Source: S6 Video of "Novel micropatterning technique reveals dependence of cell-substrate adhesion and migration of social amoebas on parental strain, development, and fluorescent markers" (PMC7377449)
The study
The authors make substrates with parallel stripes of bare glass and PEG-gel about 1.5 µm thick, and test how the social amoeba Dictyostelium discoideum adheres to and migrates on them, comparing strains, developmental states and fluorescent markers.

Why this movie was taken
It is a control for surface shape. The cells are plated directly on the untreated PDMS microfluidic chip, which has grooves 1.5 µm deep and a topography matching that of the striped substrates, but no PEG-gel or glass stripes. The cells are AX4, developed (starved, with cAMP pulses for 5 h), and express LimE-GFP (labels cortical actin filaments) and coronin-RFP (a cytoskeletal marker). The view is a single greyscale panel that looks like transmitted light, so the markers are not seen. The horizontal lines presumably come from the grooves; the paper does not label them. The printed clock runs from 00:00:00 to 00:59:40 (apparently h:min:s), about 20 s per frame. The length of the scale bar is not stated.

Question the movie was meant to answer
Does groove topography alone affect where cells sit and the direction in which they move?

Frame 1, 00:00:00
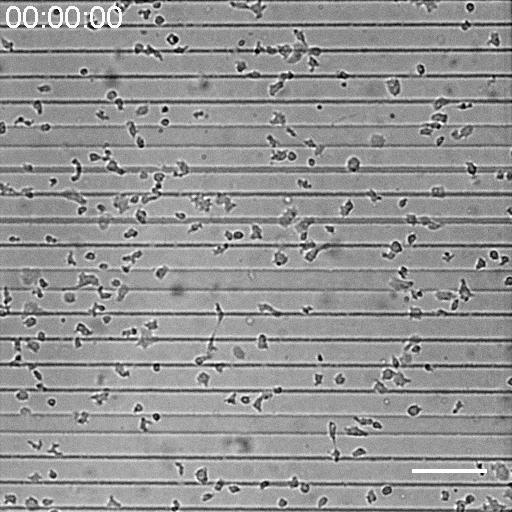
The system is a population of starved Dictyostelium amoebae, each crawling by polymerising actin into pseudopods at its front while myosin II contracts its rear. Dictyostelium lacks integrin genes and classical focal adhesions, grips many surfaces rather unspecifically, and in other work loosens its grip at least tenfold in the first 6 h of development (PMC4172474). After 5 h of starvation with cAMP pulses, such cells typically express cAMP receptors and cell-cell adhesion molecules, become more polarised, and can relay cAMP and gather into streams.

Here the PDMS is the same material throughout, so the grooves offer relief without the glass/PEG-gel contrast in adhesion. The lines repeat with the same spacing as the stripes in the companion glass/PEG-gel movie, so each strong dark line is probably a whole narrow groove or ridge with its two edges unresolved; 'edge' below means such a line. A 1.5 µm step is shallow beside a cell roughly 10 µm across, yet on much finer ridges giant Dictyostelium cells form actin patches along the ridges (PMC8942472). Alignment is therefore a real possibility.

At the start, the cells are attached and scattered over bands and lines alike, with no obvious preference. Some are compact, others are spread with several projections, and a few are elongated. One thin strand, either a stretched cell or a tether between cells, runs across the grooves. Small groups touch, but no long streams have formed. Direction of movement cannot be judged from one frame.

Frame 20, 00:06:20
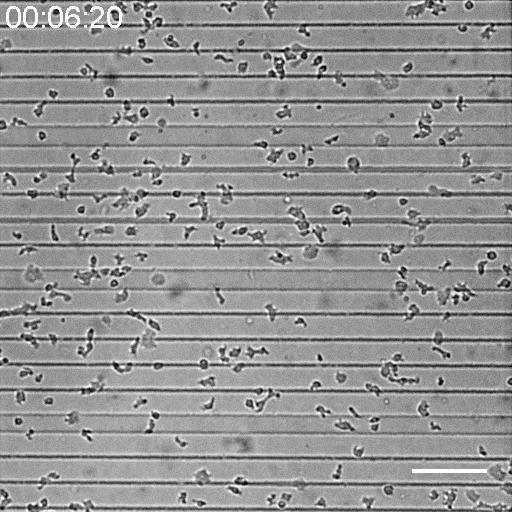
The amoebae are crawling actively and the 1.5 µm steps do not hold them. Within a minute many cells extend and withdraw projections, and over six minutes most neighbourhoods are rearranged, as expected from competing actin-driven pseudopods with rear contraction. Bodies and projections lie across the groove edges as well as along them, and cells still occupy both sets of bands. A few lie along an edge, but no common axis or shared heading emerges.

The strand across the grooves now reads as a tether between two bodies: it persists past 3 min and is gone by about 4 min, leaving a cell at each end. Another pair, drawn into a dumbbell along a band, has also separated by the end. Opposed traction probably thins such bridges until they break; late cytokinesis or loss of cell-cell adhesion are alternatives that unlabelled images cannot separate.

Small contact groups persist or reshuffle without forming long streams, so there is no sign yet of coordinated aggregation.

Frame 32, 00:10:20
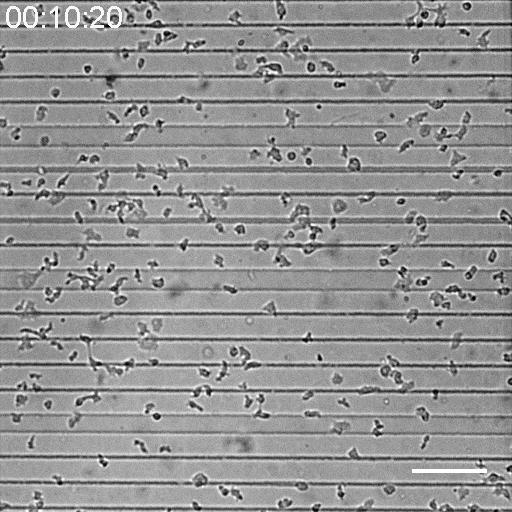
The amoebae now share a heading for the first time, and it runs across the grooves, not along them. In the lower field, 88% of the tracked moving cells shift toward the lower border between 6:20 and 8:20, while the upper field is still mixed; there 75% do so between 8:00 and 10:00. Earlier the split was about even. The drift is slow, roughly a tenth of a body length per minute, so it is easily hidden by pseudopods extending in other directions.

A turn-on that travels up the field in about 3 min, with cells moving toward where it came from, fits a relayed cAMP wave: in other work aggregating cells face and move into the oncoming wave (PMC10027319). cAMP is not seen here, and slow fluid movement is an alternative.

A second tether forms across the grooves. Two joined bodies lying across an edge draw apart from about 7 min, and by 9 min only a thin bridge links a body at one edge to a body at the next. It is still intact at 10:20. Opposed traction probably stretches it; cell-cell adhesion or late cytokinesis could supply the link.

Some cells become pale and broad while one pale cell turns compact, suggesting reversible spreading. Bodies still cross edges freely, and no long streams have formed.

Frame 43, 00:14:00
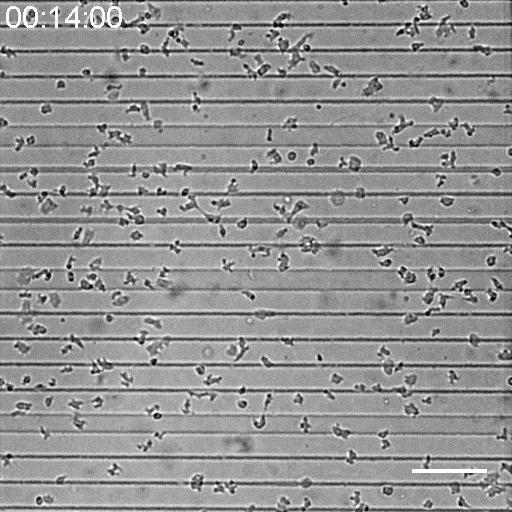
The amoebae lose their shared drift toward the lower border: 64-78% of moving cells still follow it at 10-12 min in different parts of the field, but headings are almost random after 12 min. Upper-field cells are palest near 11 min, after those below them, as expected if the same brief stimulus reached them later. Relief still confines nobody.

The cross-groove tether noted earlier thins and lengthens slowly until at 14:00 it is barely traceable between the tapered upper body and the body at the next edge. That slow stretch fits opposed traction on a shared link. Another bridge, farther up, now spans a band between two edges and remains intact.

Contacts also loosen within groups: a branched cluster in the left half breaks into smaller pieces, and a knot of pale, spread cells around a compact one opens up. In the upper right, several cells form a short, loose file slanting across a band by 13:00. This could be early head-to-tail following, but it is too brief to distinguish from chance encounters, and no long stream has formed.

A broad, pale cell near it becomes smaller and darker, again consistent with reversible spreading.

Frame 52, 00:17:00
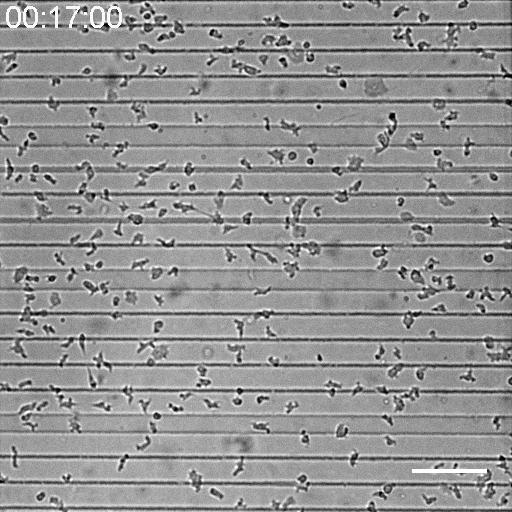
The amoebae pull apart and regroup largely independently, with only a weak tilt of headings toward the upper border, opposite to the earlier drift. The loose file in the upper right has dispersed, which weakens the idea that it was early head-to-tail following. Beside it, a small group has instead drawn out into a short curved chain across a groove edge, still no stream.

Links stretch without necessarily breaking. The bridge farther up survives all three minutes, lengthening and tilting toward the band axis as its upper body moves left. The older tether in the lower left shows clearly again at 14:40 to 15:40, reaching a body that has moved beyond the next edge, then fades after about 16:00 while tapered, tail-like bodies still face each other across the gap. Lower down, a contact group stretched across an edge is drawn into two bodies on either side by 17:00, the upper one tapering toward the edge. Opposed traction would explain all three, with link strength probably setting when each fails.

A compact, textured cell or small group in the upper right becomes broad and pale by 16:00 and stays so, probably flattening as protrusion outweighs cortical tension.

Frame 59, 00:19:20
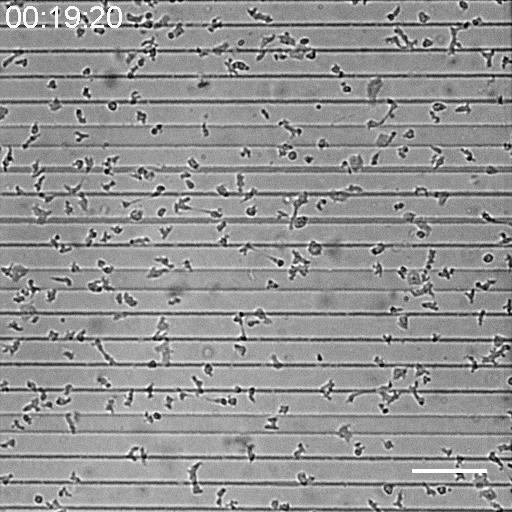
The amoebae still pull on one another in varied directions, with a weak net drift toward the upper border, which about 60% of moving cells follow. It is the reverse of the movement at 6-12 min and again not along the grooves; cells dispersing after that response, or a different weak source, are possible causes. The long-lived bridge survives and now lies nearly along its band. Two more slender links, one to its left and one below, slant within their bands. Near the centre bottom, the two bodies drawn apart across an edge prove to be still joined: a thread shows by about 18:20 and a dumbbell by 18:40, still connected at 19:20.

The tether in the lower left finally parts: its tapered bodies still face each other across an edge at 17:20 and have moved apart by 18:40. It was drawn out over roughly ten minutes. Traction probably draws out these links, though their membrane or cytoplasmic continuity is unresolved.

The broad, pale cell in the upper right narrows, so its flattening was reversible, probably as contractility regains ground. The curved chain below it opens out. A branched cluster in the lower right extends along an edge, but no stream forms.

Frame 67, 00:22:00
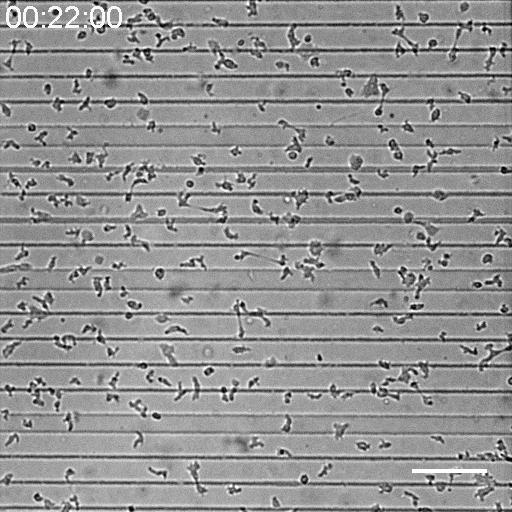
The amoebae remain in a traction contest with no common axis, and links can shorten as well as stretch, so stretching is not a one-way path to rupture. The dumbbell near the centre bottom draws in by about 20:20, then lengthens again into a thicker strand across the groove edge. Shifting pseudopods probably slacken and reload it.

The long-lived bridge survives, while the link to its left is no longer visible by 20:20. The link below lengthens and swings to lie nearly along its band. That alone could look like guidance, but the curved chain in the upper right meanwhile becomes a taut bridge across an edge by 21:00, and a pair near the top right stretches across its band. Link direction therefore seems to follow where the end cells pull.

The branched cluster in the lower right loosens rather than growing along its edge, again arguing against streaming or stable alignment.

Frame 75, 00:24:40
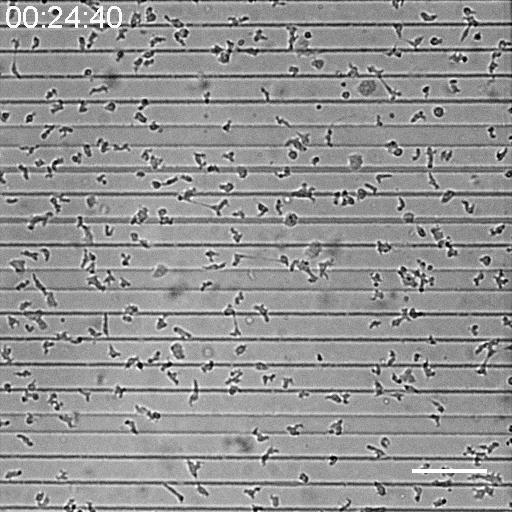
The amoebae still pull in unrelated directions, and links break on very different schedules. In the lower left, two touching bodies draw apart across a groove edge into a long strand by 23:20. It fails between 23:40 and 24:20, and the upper remnant remains as a thin rod lying across its band, so the relief does not reorient it. The long-lived bridge and the link below it both survive, the latter thinned to a fine thread. Link strength as well as load probably sets these lifetimes.

Thickness changes are fast and go both ways. In the left half, one small pale cell turns compact and dark within about 20 s, while another dark, round cell becomes broad and pale between 23:40 and 24:20. Opposite changes under one focus favour real spreading and rounding over focus drift.

Right of centre, a loose group becomes a denser knot. Local attraction or adhesion is possible, but no stream feeds it.

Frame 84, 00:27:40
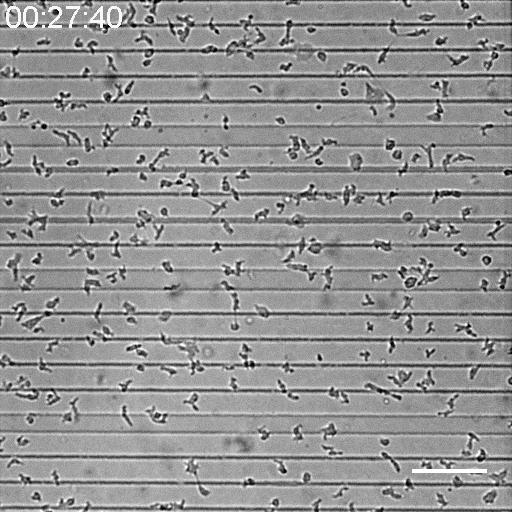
The amoebae keep changing partners and shape, with no shared heading, and the links show that the two ends need not pull equally. The long-lived bridge survives but shortens, while the fine thread below it persists past 26:00 and is gone by 27:40. The cross-groove dumbbell left of centre, intact since about 18:20, now changes form: its upper part draws into a chain spanning two bands as its lower body rounds up on a thin strand. That body has probably lost much of its grip and become the passive end.

The upper remnant that lay across its band tilts, then meets cells at the lower edge by about 26:00, so it was probably a motile, elongated cell.

Spreading continues in both halves. The round, pale cell in the upper right becomes angular by 26:40, and a broad, star-shaped cell or group opens over an edge in the left half. Its projections cross the step.

Several cells now form a loose row along one edge right of centre. Edge contact or mutual following could explain it, but their mixed orientations do not establish guidance.

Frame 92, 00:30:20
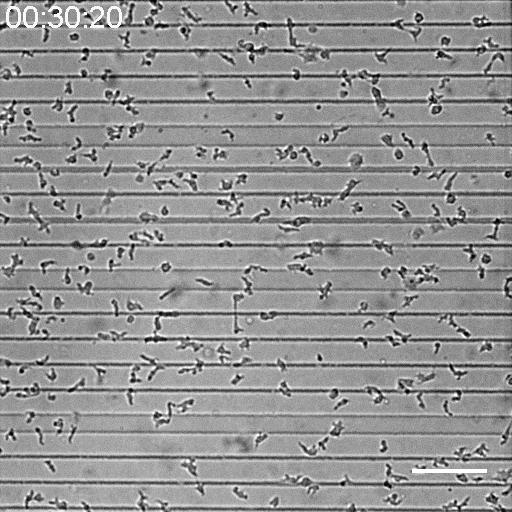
The amoebae keep trading grip for contraction, and a cell that becomes a passive end can recover. In the left-centre, the rounded lower body on the cross-groove strand tapers by about 28:40, then broadens with projections by 30:20, while the strand draws out fine and taut. It has probably regained traction, so the loss of grip I inferred was temporary. The long-lived bridge above it is still visible at 29:20 and gone by 30:00, leaving bodies at both ends.

Spreading reverses again. The angular pale cell in the upper right narrows into a darker body lying across an edge, and the star-shaped cell or group in the left half draws in along its edge from about 29:00. That last change could be local guidance, but a second branched group nearby elongates obliquely across another edge.

Right of centre, the edge-hugging row shortens into a tighter file, with a cell at one end slanting across the edge. Mutual adhesion is at least as likely as guidance, and no long stream has formed.

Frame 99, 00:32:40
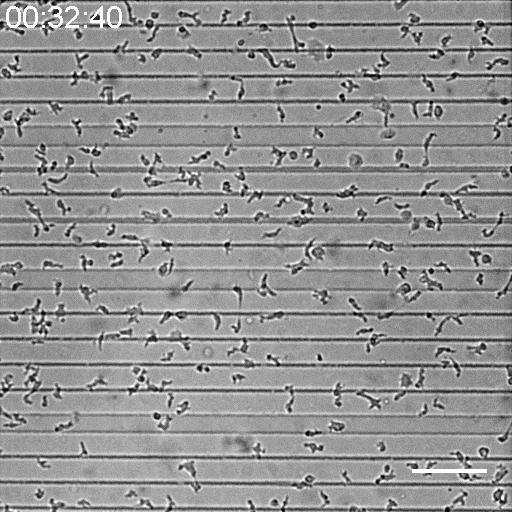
The amoebae still pull in unrelated directions, and breakup of ordered groups again argues against lasting guidance. The edge-hugging file right of centre opens into separate cells and a contact group lying partly across its band. In the lower left, loosely touching cells gather into a denser cluster straddling an edge, a local gain of contact without a feeding stream.

The left-centre strand stays taut as its upper body elongates toward it, consistent with continued pulling from both ends. To its left, cells that spanned a band separate by 32:00.

In the upper right, the darker body across an edge rounds by about 31:20, then flattens into a pale, broad body by 32:00. A second, textured cell in a neighbouring band, already separate at 30:20, flattens at the same time. The dark rod across the band between them at 32:20-32:40 appears to be a small slender cell that was already beside the upper body, so contact between neighbours explains the arrangement better than cell division.

A large, round, pale cell to their lower left barely moves, so motility is not uniform.

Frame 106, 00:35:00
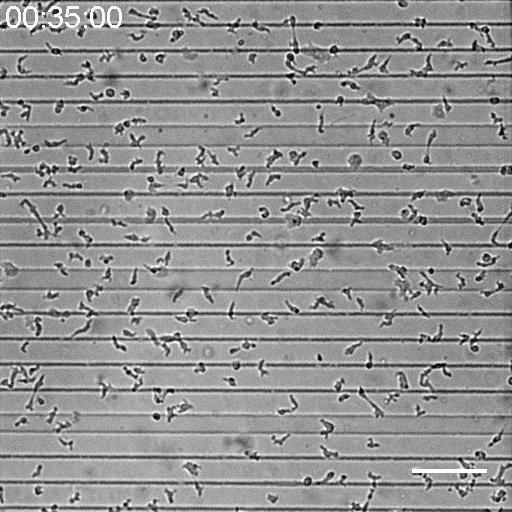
The amoebae keep loading and losing links in unrelated directions, so the relief still sets no common axis. The left-centre strand fails by 35:00, about 16 min after it was drawn out. Its upper body is now elongated and slanted with a tapered tail, while a short rod lies across the band below, so both ends probably stayed motile. The rod between the two pale bodies in the upper right has also gone. The upper body darkens and spreads along an edge, and the lower one becomes compact again, as in a return from flattening in each cell separately.

In the left half, one oblique body draws out into a long, straight rod across an edge by 34:00 and holds, while a fine thread to its right survives along its band. Load and link strength, not groove direction, probably decide which persist.

The denser lower-left cluster opens up again, so its gain of contact was transient. Two textured cells or groups in the left half flatten into broad, pale discs by about 34:40, while the large pale cell in the upper right stays put, again showing uneven motility.

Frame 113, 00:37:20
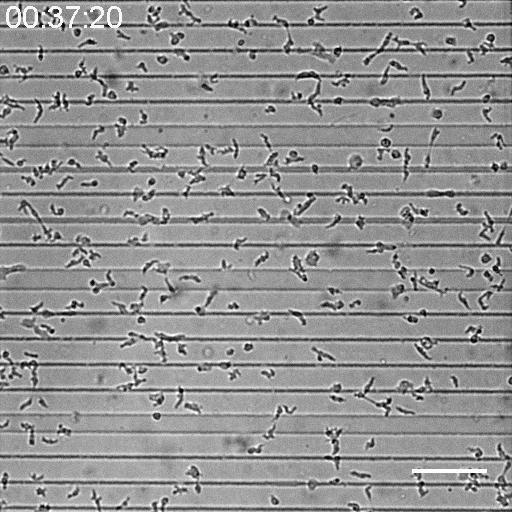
The amoebae reveal a local exception to the lack of alignment: several bodies now lengthen along groove edges, though the population still shares no axis or heading. In the right half, a pale, broad body narrows into a dark dumbbell along an edge, and a star-shaped body higher up stretches along another. At the far left, one of the flattened discs becomes an elongated body along an edge by 36:40, so that spreading was reversible too. Steps may favour adhesion or protrusion here, but the dumbbell could also be a dividing cell.

Elsewhere, the rod in the left half holds its oblique course across an edge, a cross-band bridge in the upper right survives, and a new long, slanted body crosses a band near the top right. In the left half, a short row gathers above an edge by 36:00, but several of its cells point across the band. Contact probably shapes such groups at least as much as relief, and no stream has formed.

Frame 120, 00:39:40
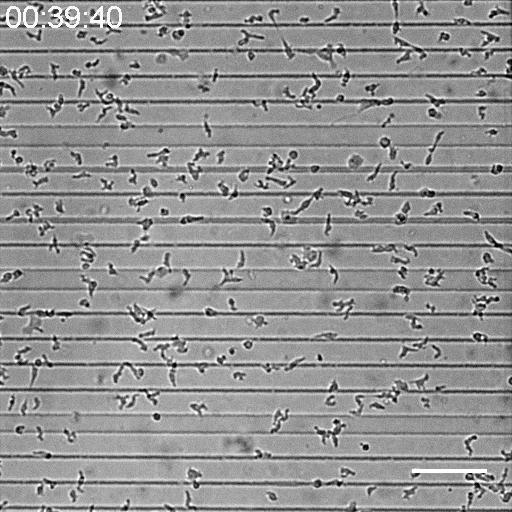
The amoebae give up most of the edge alignment seen at 37:20, so the relief again appears to bias shape only briefly and locally. The dark dumbbell in the right half draws into a compact body or close pair on its edge instead of separating, which weakens the division reading. The body stretched along an edge higher up now has a pale extension slanting away from it.

One cell right of centre shows both responses: it hangs across a band at 38:00, reaches the next edge by 38:40, then lies along it, pale and thin, by 39:40. It may spread more readily there, but it was not confined by the previous step.

The oblique rod in the left half is lost after 38:00, while the bridge near the top centre stretches into a longer cross-band strand and that in the upper right persists. Near the centre, cells gather around a pale, textured body, and a cluster compacts at an edge in the left half. Adhesion or short-range attraction could hold them, but no stream feeds either group.

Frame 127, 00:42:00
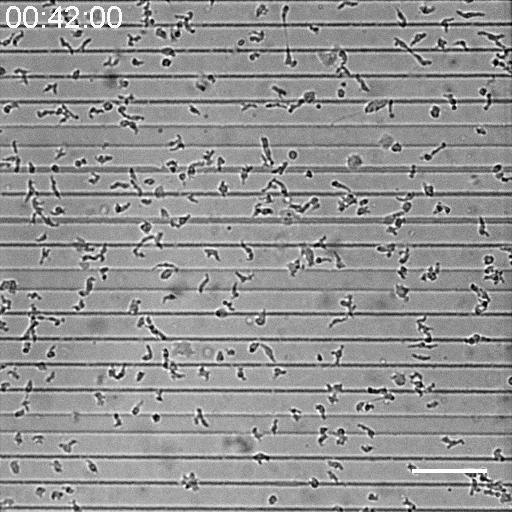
The amoebae in the lower and middle field begin to share a heading again, and it points across the grooves. Between 40:00 and 42:00, 79% of the tracked moving cells in the lower field and 70% in the middle shift toward the lower border, while the upper field remains mixed. The direction is the same as at 6-12 min, so a second travelling cue of the same origin is plausible; its nature is not visible.

The brief edge alignment fades at the same time, which supports a weak, temporary effect of relief at most. In the left-centre, a dark body held along an edge until about 40:40 then turns oblique and angular. The pale, thin cell right of centre leaves its edge posture by about 40:20. At the far left, the file hugging an edge becomes a branched group reaching across the band.

Traction still sets link direction: the long strand near the top centre survives, but swings nearly perpendicular to the grooves as its upper body shifts. The left-half cluster unpacks into a slanted chain and the central one opens out. A loose oblique file in the lower right crosses edges at 40:40 but has broken up by 42:00, so no stream forms.

One textured cell or group flattens into a very pale disc.

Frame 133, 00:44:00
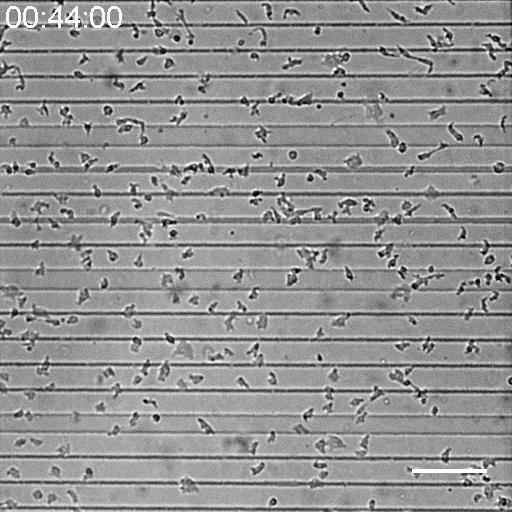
The amoebae surge together across the grooves toward the lower border, then change shape in the same order. Between 42:20 and 44:20 every one of 36 tracked moving cells in the lower field and 92% in the middle go this way, against a mixed 57% in the upper field, with a net drift of up to about a quarter of a body length per minute. Behind the surge, mostly between 42:40 and 43:20 in the lower field, slender, bent cells shorten into broader, often paler wedges. The grooves stay equally sharp, so focus drift is unlikely.

Movement toward the side where the response began, followed by a pause and shortening, fits a relayed cAMP wave: in other work developed cells move into the oncoming wave (PMC10027319) and change shape in step with it (PMC4938087). cAMP is not seen here, and Dictyostelium can also migrate against fluid flow (PMC8415421). The shared taper of many wedges across the grooves matches this heading, so the common polarity is real but not along the relief.

Many contacts loosen, while elongated cells and a cross-band bridge persist in the upper right. Local rows tighten along two edges near the centre, yet no long stream forms. The long strand near the top centre is lost by 43:00, leaving a hooked upper body.

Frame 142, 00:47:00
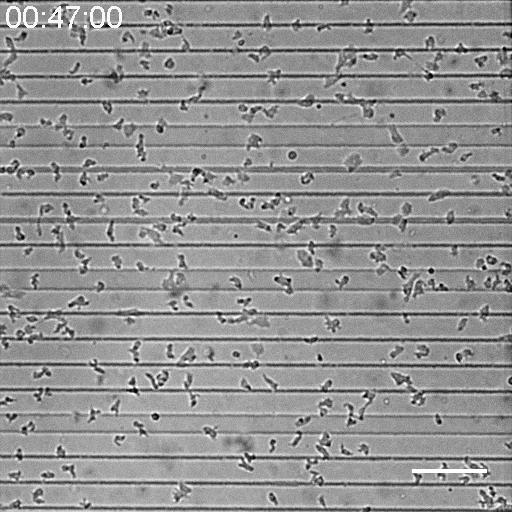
The shared surge and shape change now sweep into the upper field, so this is a travelling response, not a simultaneous jolt. From 44:00 to 46:00, 94% of moving cells in the upper field and all those in the middle head toward the lower border. Cells then slow and turn palest in sequence: at about 44:40 in the lower field, 45:40 in the middle and 47:00 at the top. The front advances by about two scale-bar lengths per minute, away from the lower left, while the cells move toward its origin. That opposition strongly favours a relayed attractant such as cAMP over fluid carrying the cells, though the signal itself remains unseen.

The tight file on an edge at upper centre stretches by 45:20, then splits into pale, wedge-like bodies by 46:00. The hooked bodies and cross-band bridge in the upper field are also lost, and one slanting strand at upper right thins to a faint thread.

Lower down, many pale wedges have become darker and lobed by 47:00, as cells renew pseudopod extension. Some drift toward the lower border continues there.

The two rows near the centre loosen, though some bodies remain on one edge. Relief therefore did not hold the rows together through the response, and no stream follows it.

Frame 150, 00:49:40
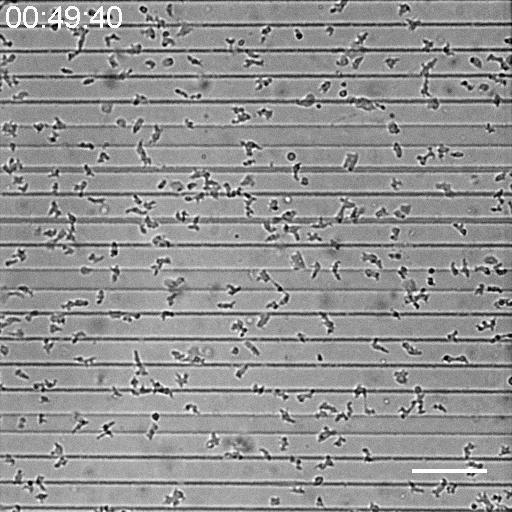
The amoebae recover from the travelling response, the upper field last. Many pale, broad bodies there have given way to darker, lobed ones, and the large pale group at upper right opens into separate cells. Movement toward the lower border fades, from about 80% of moving cells at 46-48 min to between a half and three quarters after 48:20, depending on the region. In the lower field the heading turns: about 70% of moving cells now drift toward the left, along the grooves. Because they go one way and not both, a changing signal direction is likelier than guidance by the relief alone.

Traction builds new links as motility resumes. Near the centre, a compact body or pair stretches obliquely across an edge by 48:00, thins in the middle, and leaves two bodies joined by a thread at 49:40. A short cross-band thread also appears at lower right. Parting neighbours or late cytokinesis remain possible.

Relief still has mixed effects: a long edge-hugging body or file left of centre breaks into short pieces after 48:40, while a row gathers along a lower edge, beneath a rod that crosses the band. The upper-central cells connect into a branched cluster spanning their band, perhaps through adhesion or local attraction, but no long stream feeds it.

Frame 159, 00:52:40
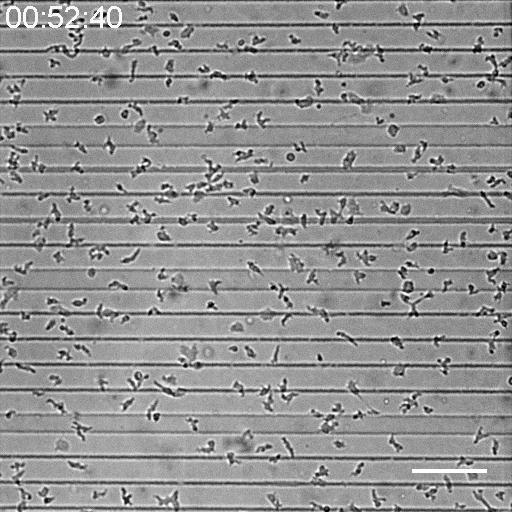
The amoebae still carry a modest common drift toward the left, strongest in the lower field, where 79% of the moving cells follow it at 50-52 min. It lies along the grooves but runs one way only, so it more likely follows a signal than the relief; the cause is not visible. Links stretch and fail regardless. The thread near the centre lengthens obliquely across an edge, stays taut to 52:00 as its upper body splays out, and is gone by 52:40, leaving two separate bodies. Traction probably broke or detached it. To the right, a compact cluster draws out by 51:40 into a thin-armed, three-way branch, suggesting that several adhering cells pull in different directions.

Relief holds shape only locally. The row on the lower edge breaks up by about 50:40, and a long oblique body then lies across that edge through 52:40. In contrast, a pale body at the right has lengthened along an edge.

Just above the broken row, a textured group flattens into a broad, very pale patch from about 50:40, so spreading continues. In the upper field, cells gather around a pale body, and a curved chain forms at upper left. The upper-central cluster persists, but no long stream feeds any of them.

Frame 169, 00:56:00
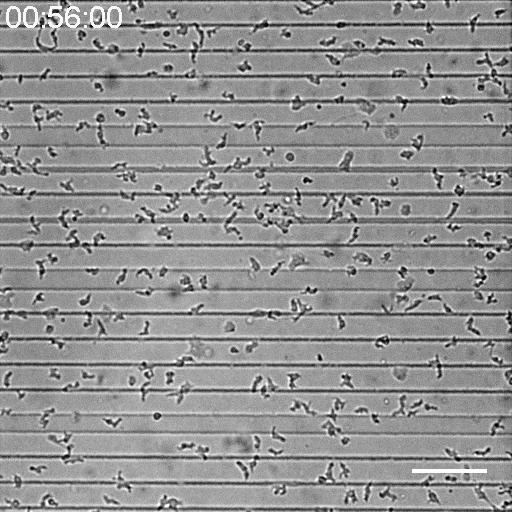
The amoebae keep gathering locally without organising into streams, and relief does not set the shape of the groups. The leftward drift shifts to the upper field, where 80% of moving cells follow it at 52-54 min, and weakens elsewhere. Near the centre, cells spaced along an edge at 52:40 reshuffle into an open, ring-like cluster straddling it by 55:00, still present at 56:00. Short-range attraction or cell-cell adhesion could hold them, whereas the older cluster to its left loosens. Below, cells line up in a curved file across edges by 53:40 but scatter by 54:20, too briefly for established head-to-tail following.

Traction continues to rearrange contacts: the three-way branch at the right opens into separate bodies, and the curved chain at upper left bends into a U-shaped loop. A slender link in the lower right is gone by 56:00.

Edge effects stay local. Below centre, a pale body lies along an edge beside a branched group crossing it. In the upper right, an angular, compact cell flattens almost in place into a pale disc, so spreading does not require a groove edge.

